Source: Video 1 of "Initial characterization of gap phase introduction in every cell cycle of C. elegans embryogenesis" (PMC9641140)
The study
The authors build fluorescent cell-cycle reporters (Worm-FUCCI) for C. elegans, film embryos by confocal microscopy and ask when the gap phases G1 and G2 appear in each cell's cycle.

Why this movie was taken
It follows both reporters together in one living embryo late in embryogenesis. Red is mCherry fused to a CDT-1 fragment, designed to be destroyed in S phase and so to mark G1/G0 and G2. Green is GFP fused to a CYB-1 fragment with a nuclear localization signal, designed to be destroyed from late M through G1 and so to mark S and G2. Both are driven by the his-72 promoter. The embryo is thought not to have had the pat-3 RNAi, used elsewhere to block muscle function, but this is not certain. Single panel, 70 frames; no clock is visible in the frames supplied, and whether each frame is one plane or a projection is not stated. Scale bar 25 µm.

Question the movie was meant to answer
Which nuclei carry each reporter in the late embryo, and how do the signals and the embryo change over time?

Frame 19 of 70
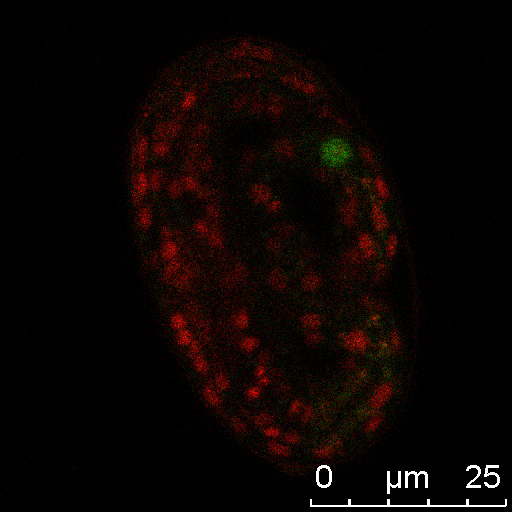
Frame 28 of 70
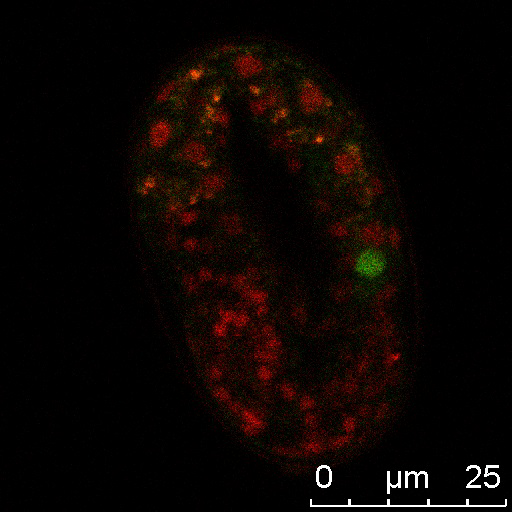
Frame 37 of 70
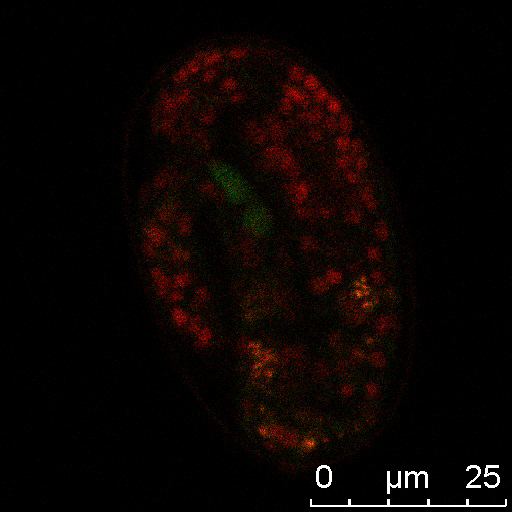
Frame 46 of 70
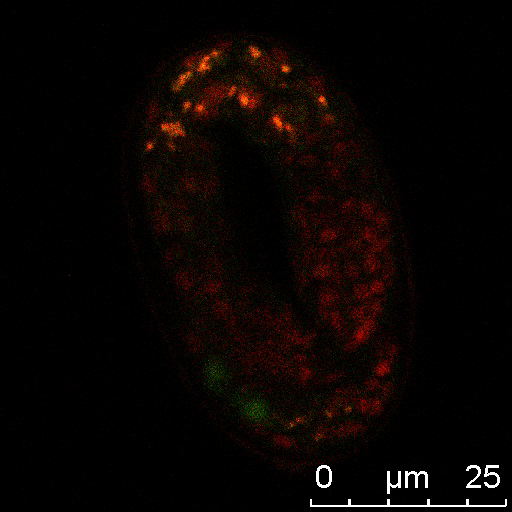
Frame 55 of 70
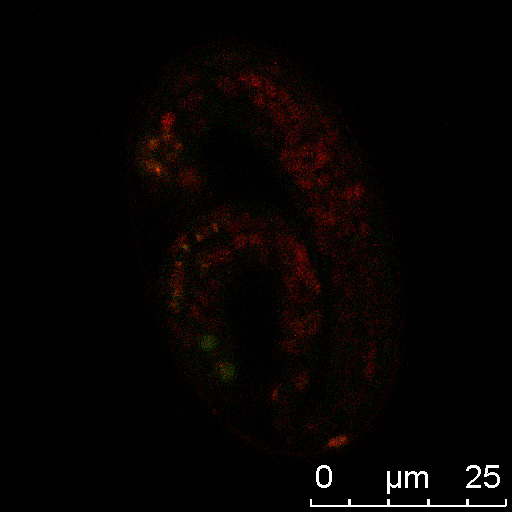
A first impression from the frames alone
The nuclear CYB-1 fragment spreads through what look like whole cell bodies, then regathers in two nuclei without a visible division. Seen: compact nuclei give way to smooth wedges, streaks and a crescent hugging the granules (frames 36, 38, 40, 42), then two separate patches (44) and two compact nuclei (46). Patch edges can be crisp while nearby granules are sharp, so blur alone is a poor explanation. Known: an NLS-tagged reporter should stay nuclear unless import fails or the envelope opens, and embryonic primordial germ cells undergo non-mitotic remodelling that sheds lobes (PMC9536838). Inference: a transient, reversible loss of nuclear retention in arrested cells, perhaps stress-induced, perhaps developmental. The background does not explain it.

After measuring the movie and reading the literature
Spreading green signal is probably ordinary cell division
In this one embryo the green nuclear marker briefly fills the cell and then reappears in two smaller neighbouring nuclei, which is best explained by the known late division of a skin precursor (probably V5Q), not by resting germ cells leaking their nuclear contents.

What cannot be tested comes first. This is one embryo and one episode, with no chromatin, envelope or membrane marker and no stated frame interval. I searched for a chromosome plate and did not resolve one. Division is therefore inferred.

The embryo has almost finished dividing, and nearly all nuclei are red. The few green ones are exceptions, and who they are decides the question. The first reader took them for the resting germ cell precursors Z2 and Z3. The source paper says Z2 and Z3 lose the green reporter after the 350-cell stage, while the skin precursors V5QL and V5QR alone stay green at late two-fold and are the last embryonic cells to divide, citing this movie. Figure S7 marks that division about an hour before hatching.

The spread is real. In 7 of 7 frames from 36 to 42 the green body covers about 11 to 25 square micrometres, more than any compact nucleus before it. Neighbouring granules stay sharp.

The claim that a pair goes in and a pair comes out does not hold. One green nucleus is seen in 32 of 34 frames before. Afterwards two neighbours are seen in 7 of 7 frames from 43 to 49, and in at least 15 of 17 up to 59. They are smaller, 4.9 against 7.5 square micrometres. In division the nuclear envelope opens, a soluble nuclear protein fills the cell, and the daughters re-import it; larval seam cells show this with another reporter. The spread cell and the pair also appear in shallow planes (frames 42, 48, 49), as skin would.

Some measurements go against a tidy account. Bystander red nuclei shrank 7 to 17%, so the nuclei are smaller but not proven half-sized. Green signal had begun to fall before the spread, and single-plane totals do not show conservation. The nuclei showed little gain in red before dividing, although Figure 4 shows red rising in G2.

The other movie cannot test the division. With pat-3 depleted the embryo arrests near two-fold with V5Q in G2, and its green nuclei stay single and compact in sampled frames.

Two sides dividing at different times, as reported elsewhere, could lengthen the apparent spread. I put mitosis at 0.94 and V5Q at 0.88. The late division is in the source paper and the mitotic spread of nuclear reporters is known. All that remains is an example of it with this reporter. Interest is low.

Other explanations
1. Reversible leak of nuclear content in arrested Z2/Z3 (first reader). Against: the paper reports CYB-1 reporter lost from Z2/Z3 after the 350-cell stage; one nucleus in 32 of 34 frames before, not an adjacent pair; smaller nuclei in a close pair afterwards; shallow position in frames 42, 48, 49. For: no chromatin marker excludes it outright; it needs no visible plate. Probability 0.03.
2. Germ cell lobe shedding. PMC9536838 describes it in quiescent germ cells, with lobes digested by endoderm; the passages read do not describe release of nuclear contents or new nuclei. Under 0.01.
3. Squeezed or overlapping nuclei, or blur. Against: 7 of 7 spread frames exceed every earlier nucleus in area; sharp neighbours. For: single planes in a rolling embryo, and two cells could overlap in frame 37. Probability 0.02.
4. Mitosis of another late-dividing cell. ABpl(r)apappppa is CYB-1 positive at 294 min but degraded about 140 min later. Probability 0.06.
5. Light stress: cannot be measured here.

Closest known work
Nearest: PMC5291519 (passages opened): larval seam cells shown at nuclear envelope breakdown in prometaphase, no nucleus until the envelope reforms, then strong nuclear signal in two daughters. Same kind of event; larval cells and a CDK sensor, not a degron reporter in the embryo.
PMC4764590 (passages opened): V5 divides late in the threefold embryo into Q and V5, and the two sides may divide at different times. Same cell and stage; seam marker.
PMC9641140 (opened): names the cell and cites this movie for its late division; does not mention the spread.
PMC9536838 (passages opened): germ cell lobes; different cell and process.
PMC7880687 (searched inside, no match). PMC10355831 (not opened; abstract): pore disassembly in the zygote.
Left as new: only that this reporter displays the expected mitotic spread in what is probably V5Q, in one embryo. No new biology.

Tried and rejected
First segmentation was captured by the scale-bar text; rerun with that strip masked. A wide green mask picked up gut granules; a red/green and shape filter removed them but left only 3 spread objects, so the looser a check areas are quoted too. Chromosome plate and furrow searched in frames 36-44: no plate resolved; a gap between two bodies in 43-44. Bystander red nuclei were measured as a size control: they shrank by 7-17%, so the earlier 'half-sized' claim is narrowed to 'smaller'. The earlier claim that signal is conserved is withdrawn as unproven.

